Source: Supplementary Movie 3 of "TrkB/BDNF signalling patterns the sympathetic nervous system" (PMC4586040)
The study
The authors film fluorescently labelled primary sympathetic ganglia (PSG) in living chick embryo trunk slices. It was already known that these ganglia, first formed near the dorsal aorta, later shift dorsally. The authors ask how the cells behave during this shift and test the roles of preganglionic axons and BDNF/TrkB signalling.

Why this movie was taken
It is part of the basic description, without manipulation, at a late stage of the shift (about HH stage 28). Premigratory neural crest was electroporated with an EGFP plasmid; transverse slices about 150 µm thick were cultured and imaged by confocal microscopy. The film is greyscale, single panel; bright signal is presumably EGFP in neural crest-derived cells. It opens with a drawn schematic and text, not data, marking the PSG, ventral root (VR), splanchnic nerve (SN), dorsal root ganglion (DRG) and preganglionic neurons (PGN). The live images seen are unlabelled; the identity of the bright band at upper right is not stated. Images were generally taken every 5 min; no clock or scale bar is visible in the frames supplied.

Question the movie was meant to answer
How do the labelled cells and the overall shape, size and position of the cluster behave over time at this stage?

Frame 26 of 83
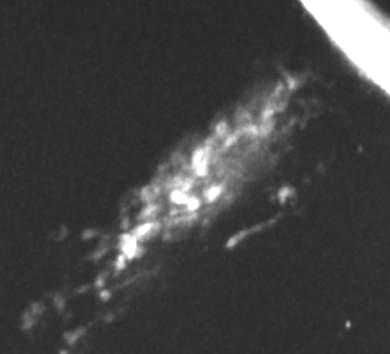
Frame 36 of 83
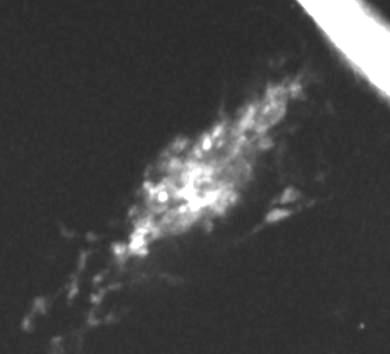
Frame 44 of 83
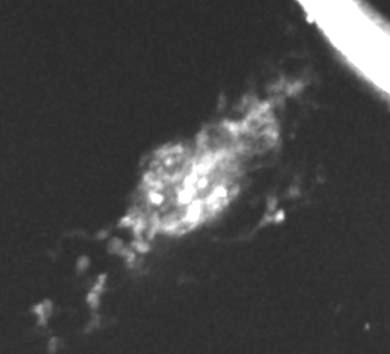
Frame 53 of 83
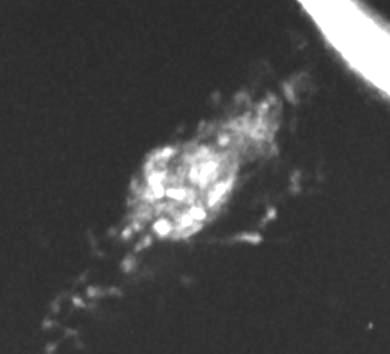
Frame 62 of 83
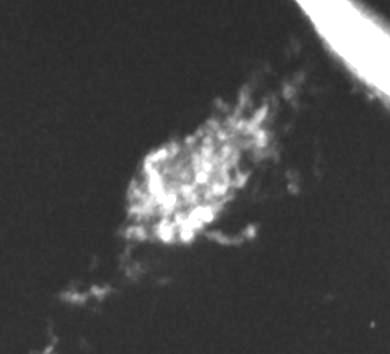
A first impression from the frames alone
An outside cell reverses direction, and its trailing process becomes its leading process. Seen: the spindle cell first moves dorsally toward the root and leaves a thin fibre behind it (frames 29-36). It then stalls and looks small and branched (40-47). The rearward fibre now reaches the ganglion flank, thickens, and carries a body along it (47-62). The cell therefore did not turn its old front; the rear process seems to have become the new path. Established: migrating neurons often move the soma along a pre-formed leading process. Inference: the retained tail may touch or sense the ganglion and pull the cell back, so capture would begin by contact and not by steering at the old front. This is one cell in projection, and a new fibre growing beside the old one is not excluded.

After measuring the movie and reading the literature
Stray cell turns back along a rear fibre
Just outside one chick sympathetic ganglion, a stray cell moves away, stalls beside a second stray cell, and a thin fibre that fades and reappears at its rear then reaches the ganglion before one cell body moves along it and joins.

As chick sympathetic ganglia round up beside the ventral root, stray cells at the edge are taken in. The first reader proposed that one such cell kept its trailing tail, touched the ganglion with it and was drawn back. The tests that would prove this (3D tracking, nuclear or membrane labels, cutting the fibre, counts with and without contact) cannot be run on these data. Everything below rests on one event in one ganglion.

The broad sequence is seen. A slender cell moves about 53 pixels (roughly 50 microns) towards the root between frames 26 and 33, then stalls. A thin rear fibre visibly meets the ganglion edge, in projection, at frames 44-47 and thickens; a body moves along it and has merged by frames 63-64. Drift cannot explain it.

Two parts do not hold as written. First, a continuous tail is not shown. Tail contrast is clear at frame 29, falls close to the blank level over most of the path in frames 30-32, and is clear again from 33. A full-strength fibre added to frames 31 and 32 is recovered. Against this, several readings in 30-32 exceed the blank maximum, a half-strength fibre would be marginal, and the later tip lies near the cell's original rear. Regrowth is the simpler reading; a faint persisting thread is not excluded. Second, two cells are involved. The spindle meets a round neighbour at 29-33, and at 41-45 the fibre root touches both bodies, so its owner is uncertain. One of the two bodies enters; the other follows, rounds up and stays outside.

The rear process is back at 33-34, before visible ganglion contact. Contact is therefore unlikely to have begun the turn, although faint signal near the ganglion edge at 36-39 means an earlier touch than 44 is possible. The turn coincides with meeting the neighbour, as in contact inhibition of locomotion, but the cause is untested.

One cell in one of five other movies is similar: in Movie 2 a wanderer rounds up, sends a process to the ganglion and moves in. Tail reuse in the final approach appears in none of five; three of those have no clear comparable cell and do not test it.

The source paper already presents this cell in the movie caption, the text and Fig. 1v-z; its supplementary PDF adds only expression data. Reversal through a new soma branch is known in cortical interneurons, and enteric crest cells also reverse. What remains is an unsettled detail of one cell.

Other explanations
(1) Retained tail becomes the leading process (reader): about 22%. For: same side, tip near the original rear, scattered above-null readings in 30-32. Against: dip in 30-32 and injection test; the one parallel cell, in Movie 2, rounded up fully before its final process.
(2) Fibre and returning body belong to the neighbour, so the spindle did not reverse: about 15%. For: at 41-45 the fibre root is continuous with a dim body from the neighbour's side. Against: the fibre leaves the spindle's own body at 33-40.
(3) The rounded bright body (40-45) divides into the two bodies of frame 51, or another swap of identity: about 7%. For: rounding, then two bodies. Against: two bodies existed before; total outside signal is flat at about 72,000-80,000. No nuclear label, so untested.
(4) Drift, focus or splicing artefact: about 1%.
Separate question, the cause of the turn: contact inhibition of locomotion on meeting the neighbour is compatible with the best explanation. For: the rear process returns at the meeting (29-33). Against: the cells stay together for about 15 frames, and both bodies later move towards the ganglion. One event, untested.

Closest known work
Nearest is the source, PMC4586040 (opened): same cell, same return, process reorientation described. Left over: only whether the fibre is the old tail or regrown, and the part played by the second cell; neither is settled here.
PMC10695954 (opened, passages): cortical interneurons form new branches at the soma, the nucleus moves into the selected one and the former leading process retracts, giving polarity reversals. Differs: cell type, no ganglion.
PMC4101823 (opened, passages): enteric neural crest cells suddenly reverse, sometimes back along a neurite. Differs: gut network.
PMC5536867 (opened, passages): neural crest cells extend a larger protrusion away from a cell contact. Differs: early crest, culture assays.
PMC4552721, PMC3877381 (not opened, abstracts only): contact inhibition of locomotion in neural crest.

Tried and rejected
Drift or splicing: rejected. Single-cell identity across 40-50: could not be maintained. Continuous tail: ridge measure, blank-path null and fibre injection; not supported in 30-32, but not excluded because several readings exceed the null maximum and a half-strength fibre is marginal. The ridge score is contaminated by the body in the nearest part of the path (frame 31: 16.1 without injection), so the judgement rests on parts farther back. The ganglion mask fails at frames 61-62, so totals from 61 on were not used. Movie 6 (ventral root cut) as contrast: no comparable stray cell in sampled frames, so no test. No paper reporting tail reuse by sympathetic precursors was found in the searches.

